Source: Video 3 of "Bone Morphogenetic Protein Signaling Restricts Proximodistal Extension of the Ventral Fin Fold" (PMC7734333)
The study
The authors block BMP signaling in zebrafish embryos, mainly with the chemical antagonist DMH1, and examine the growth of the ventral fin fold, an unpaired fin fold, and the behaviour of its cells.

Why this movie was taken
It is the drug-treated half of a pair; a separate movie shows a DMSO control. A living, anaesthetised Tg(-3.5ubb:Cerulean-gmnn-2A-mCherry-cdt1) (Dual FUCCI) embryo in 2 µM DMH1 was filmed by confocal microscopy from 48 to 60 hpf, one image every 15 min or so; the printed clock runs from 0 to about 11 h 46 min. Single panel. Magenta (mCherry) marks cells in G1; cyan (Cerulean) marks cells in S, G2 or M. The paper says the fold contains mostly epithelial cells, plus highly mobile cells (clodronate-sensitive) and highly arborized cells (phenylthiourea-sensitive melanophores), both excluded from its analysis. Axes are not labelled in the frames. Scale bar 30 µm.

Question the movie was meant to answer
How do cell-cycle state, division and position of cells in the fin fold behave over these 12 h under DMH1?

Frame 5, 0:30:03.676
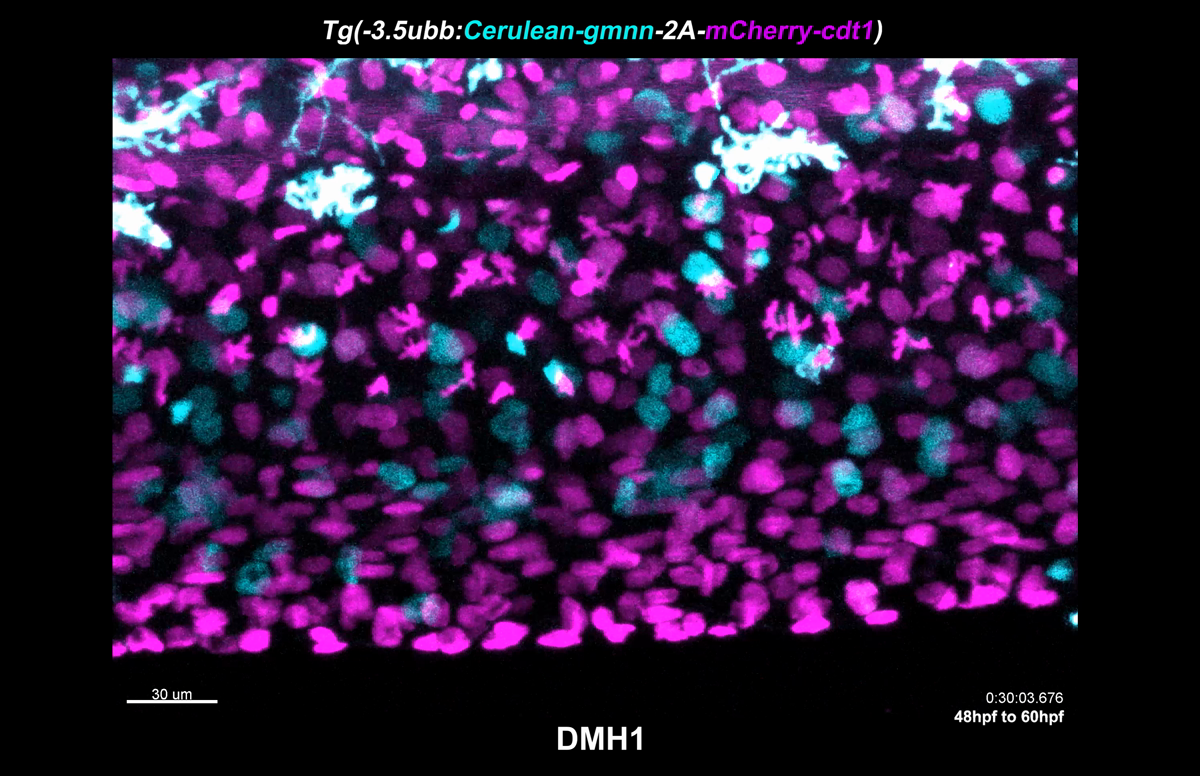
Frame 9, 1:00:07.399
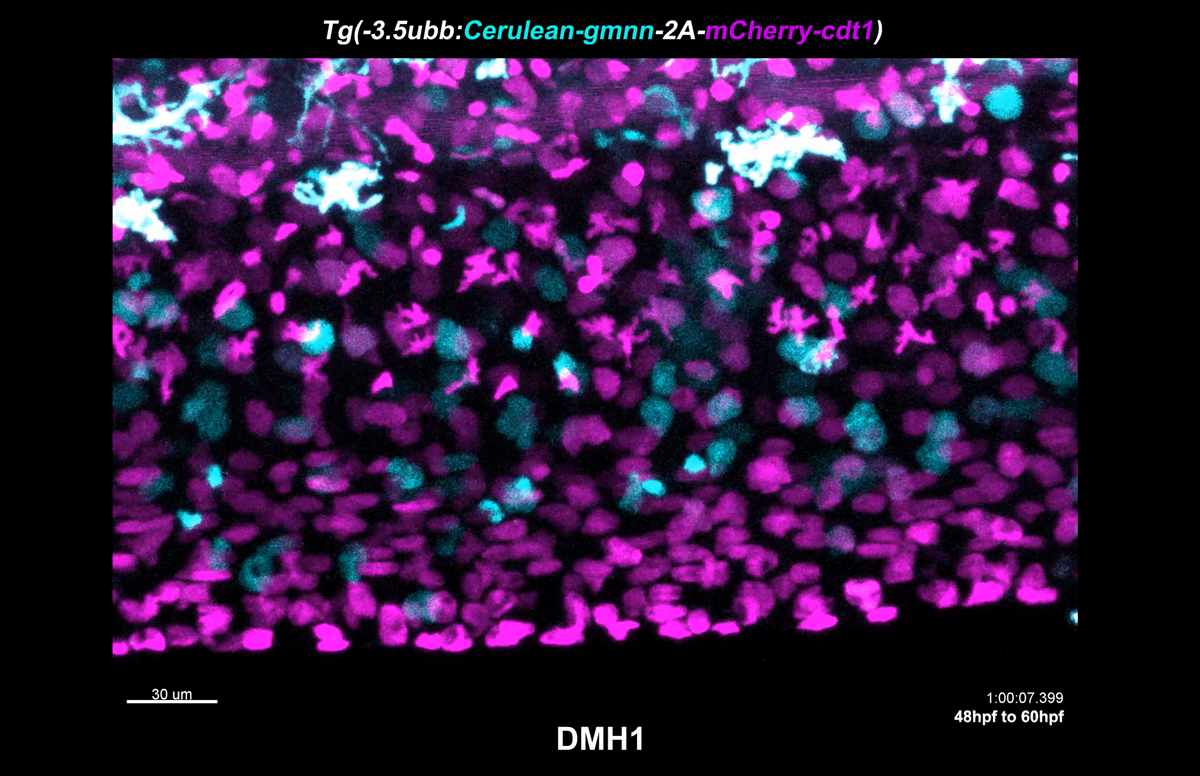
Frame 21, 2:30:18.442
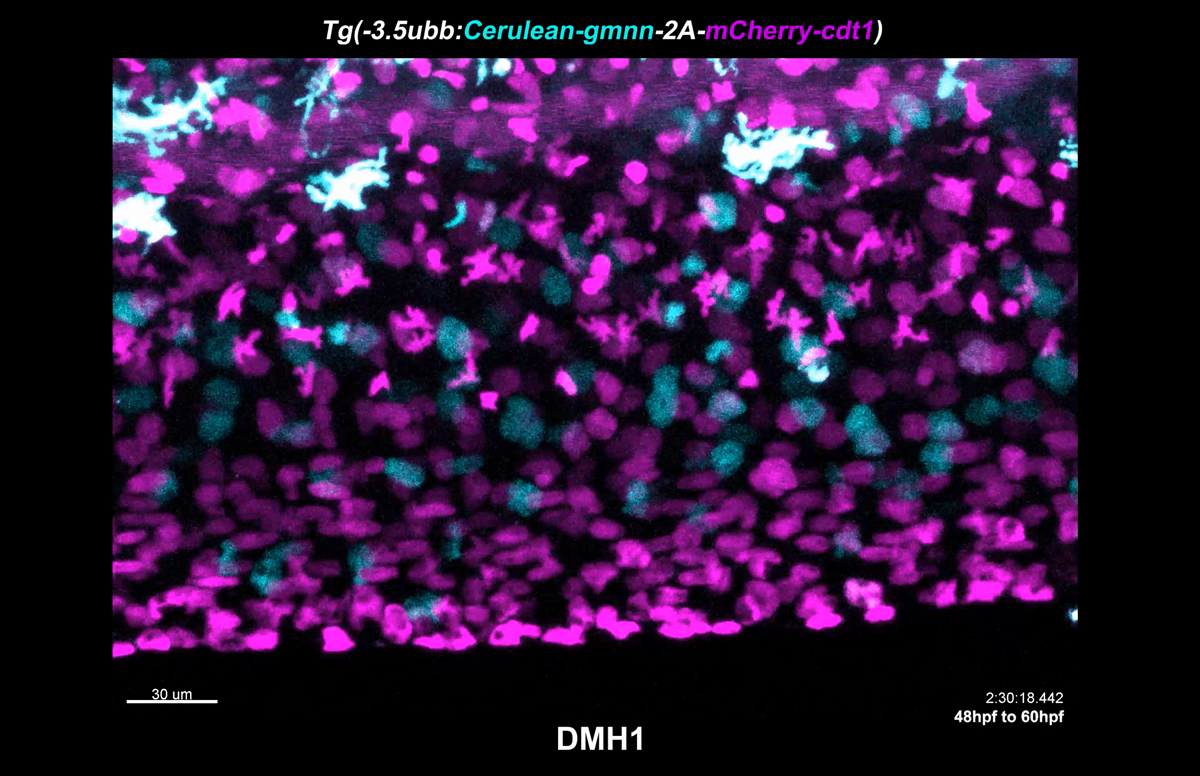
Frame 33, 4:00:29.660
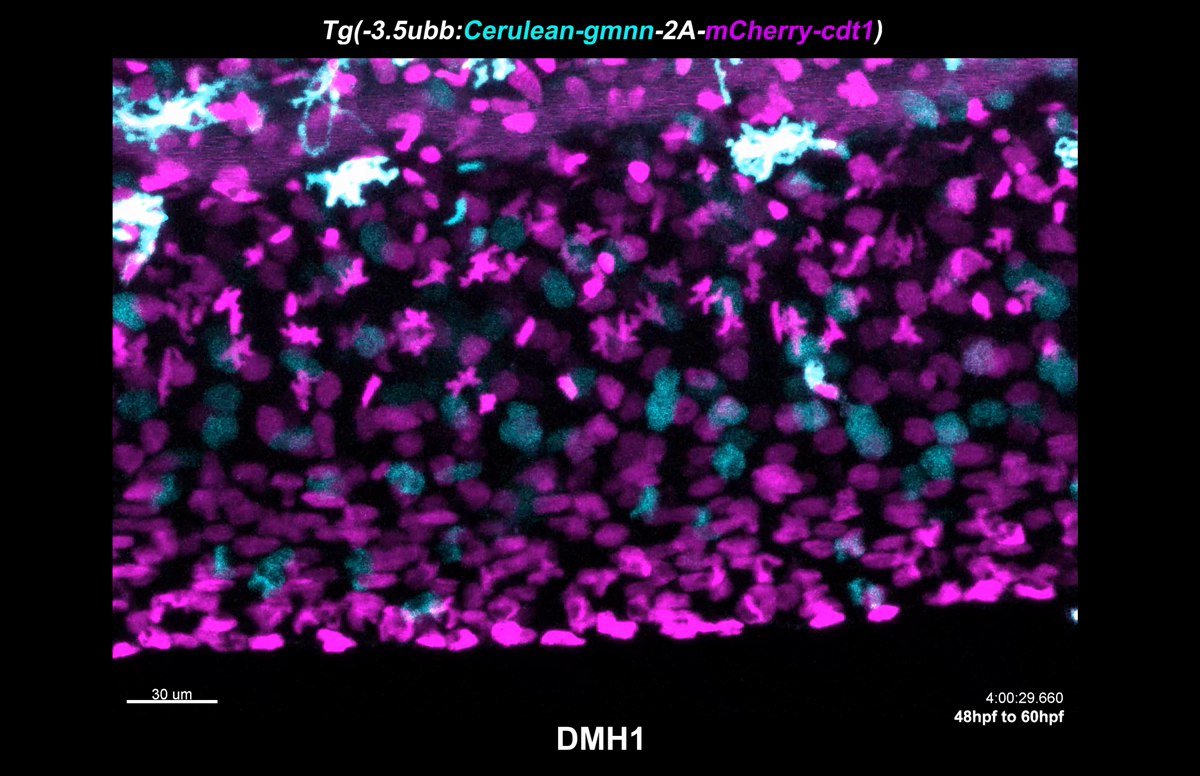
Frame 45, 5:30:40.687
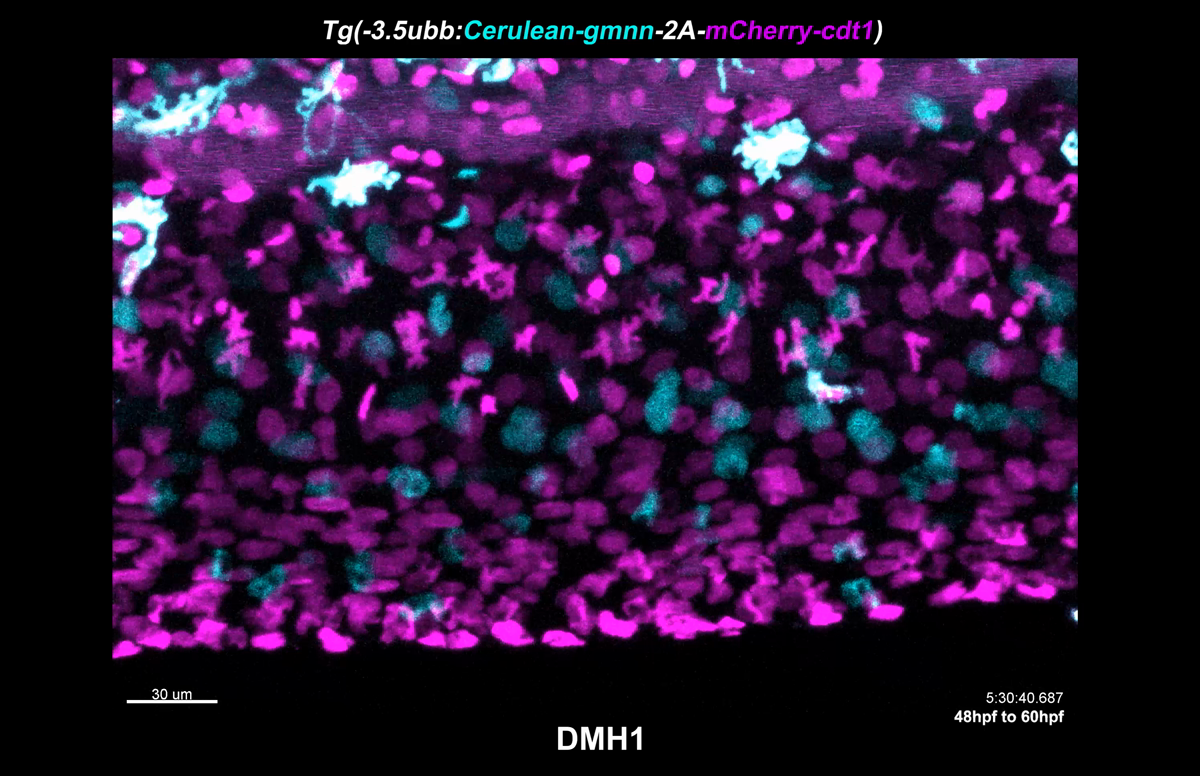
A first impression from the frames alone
Mitotic geminin clouds are very broad, suggesting that large flat superficial cells divide without strong rounding. When nuclei disperse, the reporter spreads into a faint patch that by eye is about 30 µm across (below the melanophore at 4:00-4:30; the upper-middle patch at 1:00-1:30 may combine two neighbours). The daughters then appear about 16-18 µm apart. A rounded mitotic basal cell should give a smaller, sharper disc. Periderm cells are known to be broad and flat, so dividing periderm is a plausible reading, and the cloud outline could serve as a layer marker that the nuclear reporter otherwise lacks.

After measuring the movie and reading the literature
Wide cell-cycle reporter patches during fin skin division
When skin cells in the zebrafish fin fold divide, their cell-cycle marker spreads into a faint patch that is clearly wider than 20 µm in 8 of the 15 divisions measured, too wide for a fully rounded ball in so thin a fin, but neither the real cell outline nor the skin layer can be seen in these movies.

The decisive tests, a membrane label, depth and layer markers, cannot be run on these movies. What follows is what projected patches can show.

In this reporter the cyan protein sits in the nucleus until mitosis, then fills the cytoplasm until the daughters re-form. The first reader saw that the spill is wide and asked whether flat superficial cells divide without rounding.

The spill is real and often wide. Below the trunk melanophore one nucleus vanishes, a faint patch fills its place in frames 33-37, and two daughters 19 µm apart follow. That patch is about 27 µm across, or 18-31 µm depending on the cut-off. The upper-middle patch is two neighbours dividing together. Fifteen divisions, 13 under DMH1 and 2 in DMSO, gave 19-31 µm. Testing the measure on synthetic discs showed that it reads up to 20.5 µm even for a compact cell or none. Only 8 of 15, seven DMH1 and one DMSO, are clearly wider, and each of those stays above that floor in all its cloud frames.

A second measure disagrees for many. The half-maximum width is 8-14 µm in 10 of 15, a bright core with a dim skirt, and at least 15 µm in 5. Only 4 of 15 are broad by both. A dilution estimate also suggests that several cells are thicker than their nucleus. So a domed body with thin margins remains a serious rival to a spread cell.

For the eight, a full ball is unlikely: the source paper gives the whole fold as about 17-18 µm thick, at an older stage, and a 23 µm sphere would not fit. Nuclear counts allow at most about 320 or 645 µm2 per cell for two or four layers, so these patches resemble ordinary cell areas. I put spread mitosis in these eight at 0.55.

The periderm step is untested; no event could be given a layer. An average cell at this density would be nearly as broad, so breadth is not a layer marker. Patches are larger near the trunk (p=0.035), but sizes overlap, the largest is inflated by its neighbour and small values sit on the floor. Wild-type periderm proliferates minimally after 36 hpf (PMC4169241), though superficial cells divide at 30 hpf (PMC4309568).

All four figures and the supplementary text were checked; none reports the dispersed stage; supplementary images remain unseen. What is new is small: a rough patch size in fin-fold skin.

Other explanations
(1) Rounded or domed body with thin margins, 0.35 for the broad events and at least as likely as spread cells for the other 7 of 15. For: core-plus-skirt profiles in 10 of 15; P relative thickness 3.8. Against: F, G, J, Q broad by both measures. 
(2) Spread basal keratinocytes, about 0.45 as the layer for most events. For: patch area is near mean area per cell; wild-type periderm proliferation is minimal after 36 hpf (PMC4169241). Against: no layer marker; DMH1 might change this. 
(3) Periderm, about 0.3 for the broadest proximal ones. For: superficial cells are polygonal and flat and divide at 30 hpf; DMH1 patches are larger proximally (6 vs 7 events, medians 523 vs 368 µm2, p=0.035; Spearman with y -0.75, p=0.003). Against: sizes overlap; E is inflated; small ones sit on the measurement floor; cell size may simply vary along the fold. 
(4) Two adjacent mitoses: true for the 1:00-1:45 patch (E with F). I and G show one vanishing nucleus and one pair of daughters. 
(5) Blur or out-of-focus light, about 0.1. For: soft edges; 6% sharpness dip in E/F. Against: no dip in I and J; synthetic 12 µm discs blurred by 6 px did not read above 20.5 µm. 
(6) Drug effect: unlikely, since a patch clearly above the floor occurs in DMSO, but 1 of 2 is too few to compare sizes.

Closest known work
Nearest opened: PMC4309568 (by keyword): live superficial epithelial cells at 30 hpf dividing, microridges lost before the furrow. Same tissue class and division in the superficial layer; no geminin and, in the passages read, no mitotic footprint. 
PMC4169241 (by keyword): periderm versus basal proliferation and cell size; wild-type periderm proliferation minimal after 36 hpf; no live mitotic shape in the passages read. 
PMC6234749 (opened): interphase cell shapes and areas in both layers, 24-72 hpf; area values in graphs not seen; no mitosis. 
PMC3527495 (by keyword): fin fold imaging with a Cdt1 reporter. PMC8034978 (by keyword): gastrula enveloping layer. PMC7423972 (by keyword): review; mitotic cells normally round, forced flattening prolongs mitosis. PMC10958491 (abstract only): fission without DNA replication; different. 
Left as new: only the rough size of the mitotic geminin patch in fin-fold skin, 8 of 15 at least 23 µm.

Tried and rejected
Threshold masks leaked into neighbouring nuclei. Ellipse fits collapsed onto cores or hit bounds. Sector-based extent kept, but synthetic discs showed a floor of 14-20.5 µm, so only values of at least 23 µm are used. Half-maximum widths tracked synthetic discs well (10-12 read 10, 20 read 18, 25 read 22) and are reported as evidence against, though overlapping nuclei may create some cores. First nuclear count replaced by a check. Unregistered difference maps spoiled by drift. Two-class split by size rejected: overlap. Withdrawn: the general claim that no frame contracts to a disc, and the claim that most DMH1 sizes show spreading.

